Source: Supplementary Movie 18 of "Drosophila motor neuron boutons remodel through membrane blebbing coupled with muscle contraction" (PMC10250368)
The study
The authors film neuromuscular junctions, where motor neurons contact body-wall muscle, in partly dissected third-instar Drosophila larvae. They study how new boutons (rounded swellings of the nerve ending) are added after strong stimulation, and test the roles of actin, non-muscle myosin II and muscle activity.

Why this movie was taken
It belongs to the myosin II knockdown experiments. NSyb-Gal4 drives, in neurons only, RNAi against Sqh (myosin II regulatory light chain) and the membrane marker CD4-Tomato (shown in grey), which outlines the nerve ending. Muscle is not labelled. Larvae were stimulated with high-potassium saline, then filmed live by spinning disk confocal microscopy; frames are maximum projections of z-stacks. Larvae were not anaesthetised, so muscles could still move the tissue. Single panel. The printed clock runs from 00:00 to 25:39, apparently min:s, over 271 frames (about 5.7 s apart if evenly spaced). Scale bar 2 µm. The movie's own description was cut off in the available text; identity comes from file order and the main text.

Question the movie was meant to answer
When myosin II is reduced in neurons, do the nerve endings change shape or add boutons after stimulation, and if so where, how quickly, and with or without tissue movement?

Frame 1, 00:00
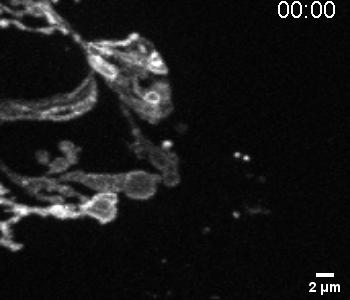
This is a motor neuron's ending on a larval body-wall muscle: the axon splits into branches that swell into boutons, which in wild-type larvae release glutamate from synaptic vesicles to make the muscle contract. High potassium depolarises neuron and muscle together, and in other work strong stimulation of this kind adds boutons within minutes. A new bouton needs membrane, cytoplasm and a local yielding of the actin cortex. Myosin II normally tenses that cortex, so lowering its Sqh light chain in the neuron tests whether neuronal contractility drives or restrains bouton addition, while the unlabelled muscle can still pull and squeeze the terminal.

At the start, the arbor is intact and already uneven. CD4-Tomato in the plasma membrane outlines rounded boutons as bright rims around dimmer interiors, most clearly two at the ends of the lower branches, about 3–4 µm across. The upper branch widens into a broad, folded lobe containing a small bright-rimmed ring, perhaps an internal membrane compartment or an overlapping bouton. A fainter, thin process runs from it toward the lower branches, where a small cluster of dim swellings also sits. Those could be recently added boutons, but one frame cannot date them, nor attribute the lobe's shape to the knockdown. The isolated bright specks beyond the terminal may be membrane fragments.

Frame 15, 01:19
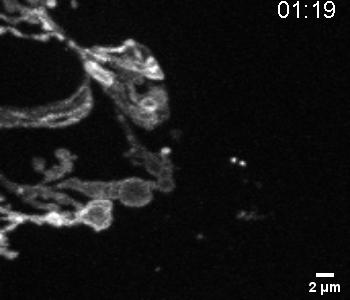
The terminal adds no bouton and does not visibly remodel in this first minute or so. The two large boutons keep their size and rims, and the dim cluster keeps the same swellings. So lowering neuronal Sqh has not left the membrane blebbing or collapsing from one moment to the next. Probably the remaining myosin, the rest of the actin cortex and attachment to the muscle are enough to hold these shapes. A minute is also too short to say whether addition is impaired.

The whole arbor instead slides slowly and steadily by about 1 µm, with branches and boutons keeping their spacing. That is movement of the preparation, either gradual muscle shortening or stage drift, and there is no abrupt twitch that would squeeze the terminal. The paired specks travel with it, so they are probably held on the tissue, whereas one nearby speck shifts and disappears, as a loosely held fragment might. The ring in the folded lobe blurs slightly, which a small focus change could explain.

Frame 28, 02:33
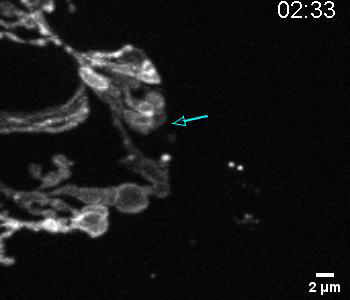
The folded lobe may be starting to bulge locally, while the rest of the terminal holds its shape. The authors' arrow, present from 01:42, singles out the lobe's outer lower margin, where a dim patch, roughly 1 µm across, now sits beside the brighter folds. This could be a nascent bouton: a patch of membrane yielding where the cortex is weak or poorly attached, with cytoplasm pushed in by internal pressure. However, the edge has barely advanced, so refolding or a slight focus change in the lobe fits as well. The ring inside the lobe also loses its clear centre by 02:33, again without proving remodelling.

The end boutons and dim cluster gain no new swelling, which weakens the idea that reduced Sqh loosens every bouton at once. The arbor keeps sliding gradually, by just under 1 µm, without a twitch, so no abrupt muscle contraction visibly accompanies the change at the lobe. Slow, sustained muscle tension remains possible.

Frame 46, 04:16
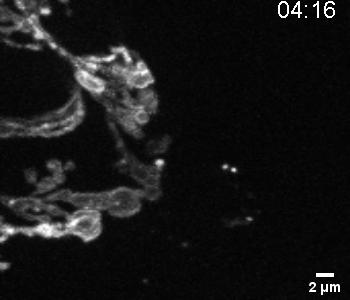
The folded lobe has pushed out what is probably a new bouton. Until 02:56 only a faint patch, present since the start, lay beyond its lower margin. At 03:02 membrane bulges from that margin toward the patch, by 03:08 it is a dim swelling about 2 µm across on a tapering stalk, and by 03:13 no stalk is visible. Emergence within about 20 s fits pressure-driven, bleb-like outflow through a locally weak cortex better than slow assembly at the tip, though lobe membrane moving into the imaged depth could contribute.

At 03:13 the tissue jerks: the lower branches move nearly 0.5 µm and return by 03:19, while the lobe moves much less. Uneven displacement with recoil looks like a brief muscle twitch rather than stage drift. The lobe began to bulge before it, so this visible twitch did not start the outflow, although it could have helped to thin or break the stalk, and shorter twitches could fall between frames.

In the dim cluster, a side spur that was already there rounds up to nearly 1 µm between 03:19 and 04:16, a second and more gradual addition that follows the twitch. Neuronal Sqh knockdown therefore does not abolish such outgrowth here. The lobe's ring is distinct again, so its earlier blurring was probably refolding or focus.

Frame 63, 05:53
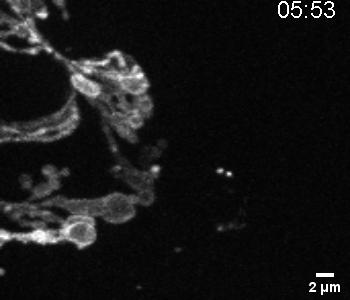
The terminal is now holding its recent outgrowths rather than adding more. The swelling beyond the folded lobe persists for the whole interval without enlarging. It stays dim, and by 05:53 it begins to draw apart from the small rounded patch at its outer side, which lay there before the swelling emerged and is probably a separate, older fragment or bouton. The nub on the dim cluster also stays just under 1 µm. Fast growth followed by a stable size fits a bleb-like protrusion that stops as pressure falls or a new cortex assembles, but neither is measured here. Neither outgrowth retracts, which argues against brief blebbing, at least over these minutes.

Small dark gaps open among the lobe's folds from 04:33 and remain, so its membranes are probably separating or rearranging slowly, although a change in depth could contribute. The arbor slides almost as a unit by nearly 1 µm, gradually and without a twitch. That sustained movement brings no visible new bouton, so tissue displacement alone is not sufficient here.

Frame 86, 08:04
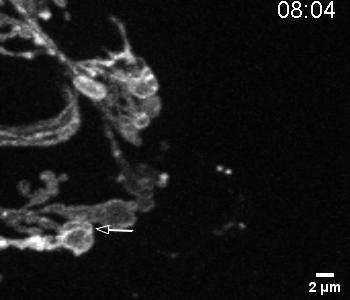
The folded lobe gains a thin, filopodium-like process rather than another rounded bouton. Its upper margin shows no process at 07:30; one frame later, at 07:36, a faint strand stands there, and by 07:47 it is bent and approaches 5 µm, after which it hardly lengthens to 08:04 while the nearby membrane fold is drawn toward its base. In other high-potassium preparations filopodia grew over 1–5 min (PMC6709223), so this near-instant appearance fits a membrane tether pulled by moving tissue, or an existing strand entering the imaged depth, at least as well as actin-driven extension.

Below the lobe, the earlier outgrowth does not retract. Between 05:53 and 07:13 it moves about 1.5 µm, much more than the paired specks, and settles as a dim ring beside the bright spot where the thin branch meets the lower branches, leaving only the older faint patch behind. It is probably free of the lobe, or held by a tether too faint to see.

The lobe and lower branches shift in different directions by about 1 µm, so the terminal is mildly deformed, gradually and without a twitch. The authors' new arrow marks the upper edge of the brighter end bouton, where a membrane cap was already present; its outline changes slightly, but no separate bouton is clear. The cluster's nub persists.

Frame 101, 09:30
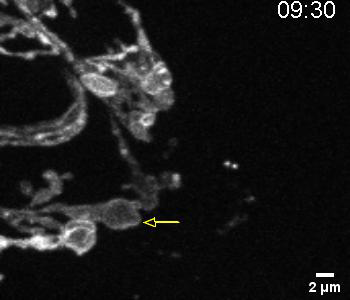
The terminal is being stretched unevenly while it remodels slowly. The folded lobe moves about 1.3 µm, whereas the lower end boutons barely move, a gradual mismatch that slow muscle tension, or tissue deforming unevenly, could produce.

The lobe's thin process persists for the whole interval, broadens into a wedge at its base and by 09:30 reaches the edge of the field, now at least 6 µm long. That weakens the idea of a passing focus artefact, but does not separate actin-driven growth from membrane drawn out under tension.

Where the thin branch from the lobe meets the lower branches, a dim compartment just over 1 µm across slides against the bright spot at 08:33 and stays there. It is probably the lobe's earlier outgrowth, which reached this junction by 07:13, still moving along rather than a fresh bud; overlapping older membrane could hide part of it.

The authors' new arrow, from 09:18, marks the outer edge of the dimmer end bouton. Its contour becomes rounder with a slight point, but no bouton has separated. The brighter bouton keeps its cap, with no clear addition.

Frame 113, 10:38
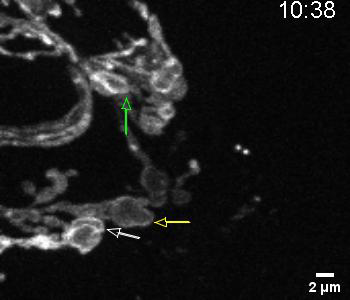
The terminal is reshaping at several sites at once, mainly through gradual bulging of existing boutons. The dimmer end bouton pushes out a rounded lip, lengthening from about 4 to 5 µm with a shallow furrow behind it, so local outgrowth is now more convincing. The brighter bouton's cap becomes a clearer crescent at its newly arrowed edge, but has not separated.

The lobe's thin process fills out into a tube about 1 µm wide with a waist, as if membrane and cytoplasm are flowing into it. Filopodia can precede boutons in other stimulated terminals (PMC6709223), but tissue drawing more of the lobe along the strand would look similar.

Where the thin branch meets the lower branches, fuzzy membrane resolves into an oval about 3 µm long. Between 09:52 and 10:09 a dim swelling nearly 2 µm across comes out from behind the bright spot, which is left on a thin stalk. It is probably the lobe's travelled outgrowth, about its original size, rather than a new bouton.

The folded lobe's pointed lower end rounds up, and the elongated bouton beside it shows a clearer interior. Cytoplasm shifting under pressure could explain this, although myosin-independent cortical forces or external tension also fit. Tissue slides by 1–2 µm, unevenly but without a twitch, so abrupt muscle contraction is not visibly required.

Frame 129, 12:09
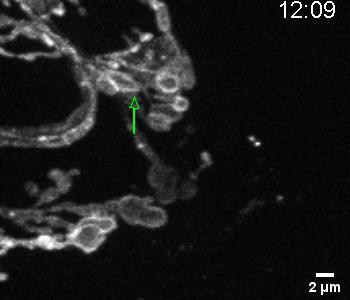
The two lower end boutons are now budding, slowly and next to each other. On the brighter bouton, the cap bulges outward from about 11:24 and by 12:09 is a compartment roughly 2 µm long, with its own CD4-Tomato rim and a bright boundary against the parent. The parent's base hardly moves while the cap advances about 1 µm, so this is real outgrowth rather than drift. The dimmer bouton's lip lengthens until the bouton is bilobed, about 5.5 µm long with a clear notch. Neither bud has visibly pinched off, and projection cannot show whether the cytoplasm remains continuous.

Gradual bulging over a minute or more fits membrane and cytoplasm flowing into a yielding cortex, perhaps helped by reduced myosin tension, but actin-driven growth is also possible.

The lobe's former thin process is now a bouton-like tube roughly 1.5 µm wide, and the dim bouton on the lobe's outer flank stretches along its base. In the lobe itself, two rounded rings become distinct between 11:06 and 11:24, either boutons rounding up or a change in depth. Tissue slides gradually and unevenly by 1–2 µm, so slow stretch may contribute, but no twitch precedes the budding.

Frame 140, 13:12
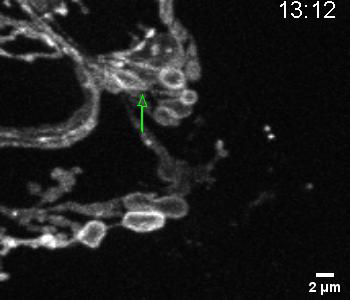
The brighter end bouton turns its bud into a large new bouton. From about 12:21 its tip advances fairly steadily, roughly 5 µm by 13:12, well beyond the parent's shift of under 1 µm. By 12:43 parent and bud share one smooth CD4-Tomato outline, so the bright boundary I took for a partition was probably a fold or overlap. A neck forms, and between 13:00 and 13:12 it thins to a fine thread just under 2 µm long. The new bouton, nearly 5 µm long, remains tethered while the parent's outlined area falls to about half, so membrane and cytoplasm probably flowed across before the neck narrowed.

This fits pressure-driven outflow; tension in the membrane could then thin the neck without full neuronal myosin II. The dimmer bouton also lengthens, to about 7 µm. Tissue slides the same way by 1–2 µm without a twitch, so pulling may help.

On the folded lobe's outer flank, the stretched dim bouton starts to come away from about 12:26 and by 13:12 is a beaded strip beside the tube, either pulled off by the stretching lobe or dividing as it elongates. The dim swelling beside the thin branch loses its outline, either by collapse or by leaving focus.

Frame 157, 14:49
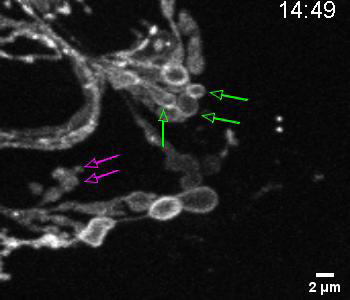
The brighter end bouton's offspring is rounding up rather than growing. It shortens from nearly 5 to about 4 µm, and membrane tension and internal pressure would favour that rounder shape. The new bouton moves nearly 3 µm outward while the parent moves less and is drawn to a point, lengthening the thread to nearly 4 µm without breaking it; tension along the thread is likely. The dimmer bouton's distal bulb advances about as far and swells to roughly 4 µm long, beyond the tissue's slide of just over 1 µm.

The elongated bouton beside the folded lobe, arrowed since 10:38, is extending a blunt finger. It edges forward until 14:32, then its tip advances nearly 2 µm by 14:49 to overlap the neighbouring bouton cluster, where it shows as a small bright ring. The specks and ring bouton barely move in those seconds, so bulk muscle movement did not carry it; fast pressure-driven flow fits.

The beaded strip on the lobe's outer flank now stands clear, with a dark gap behind it. Dim swellings along the thin branch regain outlines, so the earlier loss was probably defocus, not collapse. The dim cluster, now arrowed twice, only begins to bulge at the lower arrowed corner, by under half a micron.

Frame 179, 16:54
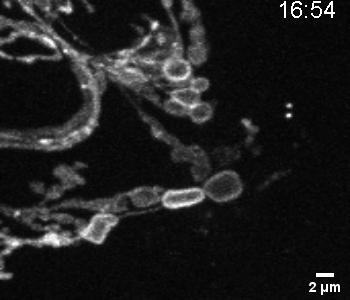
The terminal is being stretched while it keeps adding boutons at the lobe and the dim cluster. The brighter end bouton's offspring lengthens by about 1 µm and thins to just over 2 µm, reversing its earlier rounding, while its tether extends to about 4.6 µm without breaking. The dimmer bouton's distal bulb moves about 3 µm and rounds up, against just under 2 µm for the paired specks and about half a micron for the ring bouton. Tension along the branch could explain both, with continued filling of the bulb. Its link to its parent is hidden behind the stretched bouton.

Beside the folded lobe, crowded membranes separate into four distinct boutons, about 2–3 µm each. One is probably the tip of the elongated bouton's finger: its bright ring stays among them, rounds up by about 15:17 and does not retreat, while the finger behind it fades to thin, uneven membrane. That would be addition by outflow from an existing bouton. The outermost moves clear of its smaller neighbour by 15:29, then stays put, so outgrowth or unstacking fits.

In the dim cluster, the lower arrowed corner draws out into a blunt arm, its tip advancing about 0.7 µm after 14:49 while the neighbouring dim bouton stays still, so this is a slow local outgrowth. No twitch occurs.

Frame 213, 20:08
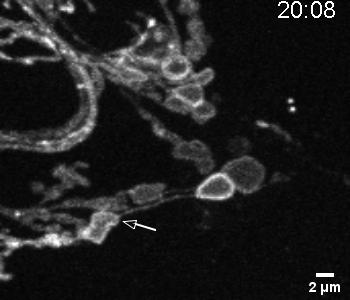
The two newest end-bouton offspring are travelling farther from their parents, leaving thin membrane tethers. The brighter end bouton's offspring moves nearly 4 µm while its parent stays almost still and the paired specks shift only about 0.7 µm, so bulk tissue sliding cannot account for it. It first lengthens to nearly 6 µm, then from 17:57 its rear tapers while its front slows, leaving a teardrop just over 4 µm long and 3 µm wide. Trailing membrane has probably passed into the tether, now nearly 9 µm long, as cytoplasm shifted forward.

The dimmer bouton's bulb advances about 2.5 µm, mostly before 18:31, and becomes slightly larger and rounder. A second thread, exposed between the shrunken parent and the teardrop, is probably its previously hidden link. Membrane tension or local pulling could stretch both; neither tether visibly severs despite reduced Sqh.

The dim cluster's new arm extends a further 0.4 µm or so into a narrow finger, mostly before 18:54, then stops; the neighbouring dim bouton does not move, so outgrowth there is local and slow. By the folded lobe, the smallest bouton slowly elongates, possibly budding. The newly arrowed corner of the brighter bouton's parent bulges only slightly. No twitch occurs.

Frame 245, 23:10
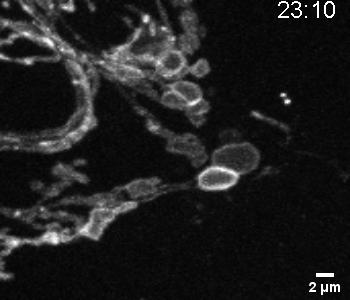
The terminal is adding smaller outgrowths while its two detached-looking boutons settle. The brighter bouton's parent extends the corner that had barely bulged: it sharpens by 21:11, draws out along the tether's path from about 22:08, and is a blunt finger nearly 3 µm long by 23:10. Its parent hardly shifts, so this is real protrusion, with cytoplasm probably filling the tether's base. Actin-driven growth is also possible.

By the folded lobe, the small elongated bouton rounds up by 21:11 into a bouton about 2 µm across on a narrow neck, confirming the budding suspected earlier. The lowest bouton of its neighbouring cluster gains a nub of about 1 µm, a second bud or a partner coming out from behind it. The thick curved branch, smooth until now, also begins to bulge on the outer side of its bend from about 21:30, so outgrowth is not confined to the end boutons.

The teardrop becomes an oval, its tapered rear rounding last, perhaps as the pull from its tether eases; the thread looks fainter, but a break is not shown. The dim bulb flattens to about 5 by 3.5 µm, probably deformed by tissue sliding about 1 µm. No twitch occurs.

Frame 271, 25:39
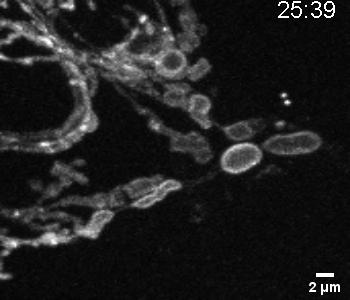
After a slow start, the terminal makes a burst of outgrowth in the last half minute. The brighter bouton's parent first inflates its finger gradually and shrinks as it fills. By 25:39 the finger is a waisted, beaded compartment nearly 6 µm long, joined to the parent by a thin thread, consistent with cytoplasm flowing into it while tension narrows the connections. On the curved branch, the bulge at the bend fills slowly into a rounded bud about 1.5 µm wide and just under 1 µm high, still broadly attached.

Beside the folded lobe, the lowest bouton's nub becomes an oval about 3 µm long by 25:16. By 25:39 it lies about 3 µm farther out on a thin tether, which supports the second bud suspected earlier. The dim bulb then moves about 5 µm within 23 s and stretches to roughly 6.5 by 2.5 µm, while the bright oval moves just over 2 µm.

These shared outward movements suggest a local pull or fluid shear, perhaps added to internal pressure. The paired specks and main branches barely shift, so a whole-tissue twitch is unlikely, though a local muscle contraction remains possible. Reduced Sqh has not prevented addition here; without a matched control, the movie cannot show whether it promotes it.

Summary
A motor neuron ending can add boutons by pushing membrane and cytoplasm out through a locally yielding actin cortex. Neuronal myosin II is targeted here by Sqh RNAi, and the unlabelled muscle can still load the terminal mechanically.

The arbor remodels little at first. A dim swelling leaves the folded lobe at about 03:08, just before a brief tissue twitch at 03:13, and by 10:38 has probably travelled to the far side of the thin branch's junction rather than retracting. A small nub on the dim cluster, rounded by 04:16, persists to the end. A thin process seen on the lobe from 07:36 fills into a bouton-like tube by 12:09. From about 10:38 to 12:09 both end boutons bulge. The brighter one pushes out a large bouton by 13:12, leaving a thin tether, and its parent shrinks. The dimmer one forms a bulb that is well separated by 16:54. By then the finger of an elongated bouton has probably added one bouton to the group beside the lobe, and the dim cluster is drawing out a second arm. Both end-bouton offspring travel outward until about 20:08. The brighter parent then extends a second compartment, the curved branch grows a small bud at its bend, and a bouton beside the lobe adds another on a thin tether by 25:39. Tissue otherwise slides gradually and unevenly.

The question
Partly answered. With neuronal Sqh targeted, this terminal still changes shape and adds boutons, at the end boutons, around the folded lobe and, on a smaller scale, at the dim cluster and a branch shaft. The main outgrowths begin about 10 minutes into filming and take from under a minute to several minutes; 10:38, 13:12, 16:54 and 25:39 show them best. No abrupt whole-tissue twitch visibly precedes them, and the large buds advance farther than their parents or the paired specks. The one visible twitch, a reversing movement of nearly 0.5 µm, followed the start of the first outgrowth. Slow stretch, a local pull or twitches shorter than the 5.7 s frame interval could still contribute. The study's wild-type movies also show fast budding, within about 30 s on a narrow neck, and slow swelling over many minutes, so neither pace is peculiar to the knockdown. The movie cannot show whether knockdown raises, lowers or alters bouton addition: it is one terminal, without a matched count, a measure of remaining Sqh, or the exact time since stimulation.

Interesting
1. The brighter parent's outlined area falls to about half as its bud fills, and each end-bouton offspring resembles its parent in CD4-Tomato brightness (16:54). Existing membrane and cytoplasm are probably redistributed rather than newly supplied. I am moderately confident. Volumetric imaging and photoconversion of a parent's membrane would test this.

2. The tether from the brighter bouton lengthens to nearly 9 µm, and a beaded compartment later grows along its path. Stretching is clear, but continuity is uncertain once the thread becomes faint. Poor scission after myosin loss is a guess, since a wild-type bouton in the study also stays on a neck. Photobleaching of cytosolic GFP would test continuity, and tether lifetimes could be compared with controls.

3. New boutons move readily: the lobe's first outgrowth wanders past the thin branch, and the dim bulb shifts about 5 µm in the last 23 s while the specks barely move. They may be weakly anchored to muscle; newly formed boutons of this kind initially lack postsynaptic specialisations (PMC6709223). I am confident of the late movement but not of the cause, since a local pull or fluid flow could act too. Labelling muscle, postsynaptic Dlg and integrins, with and without blocked contraction, would help.

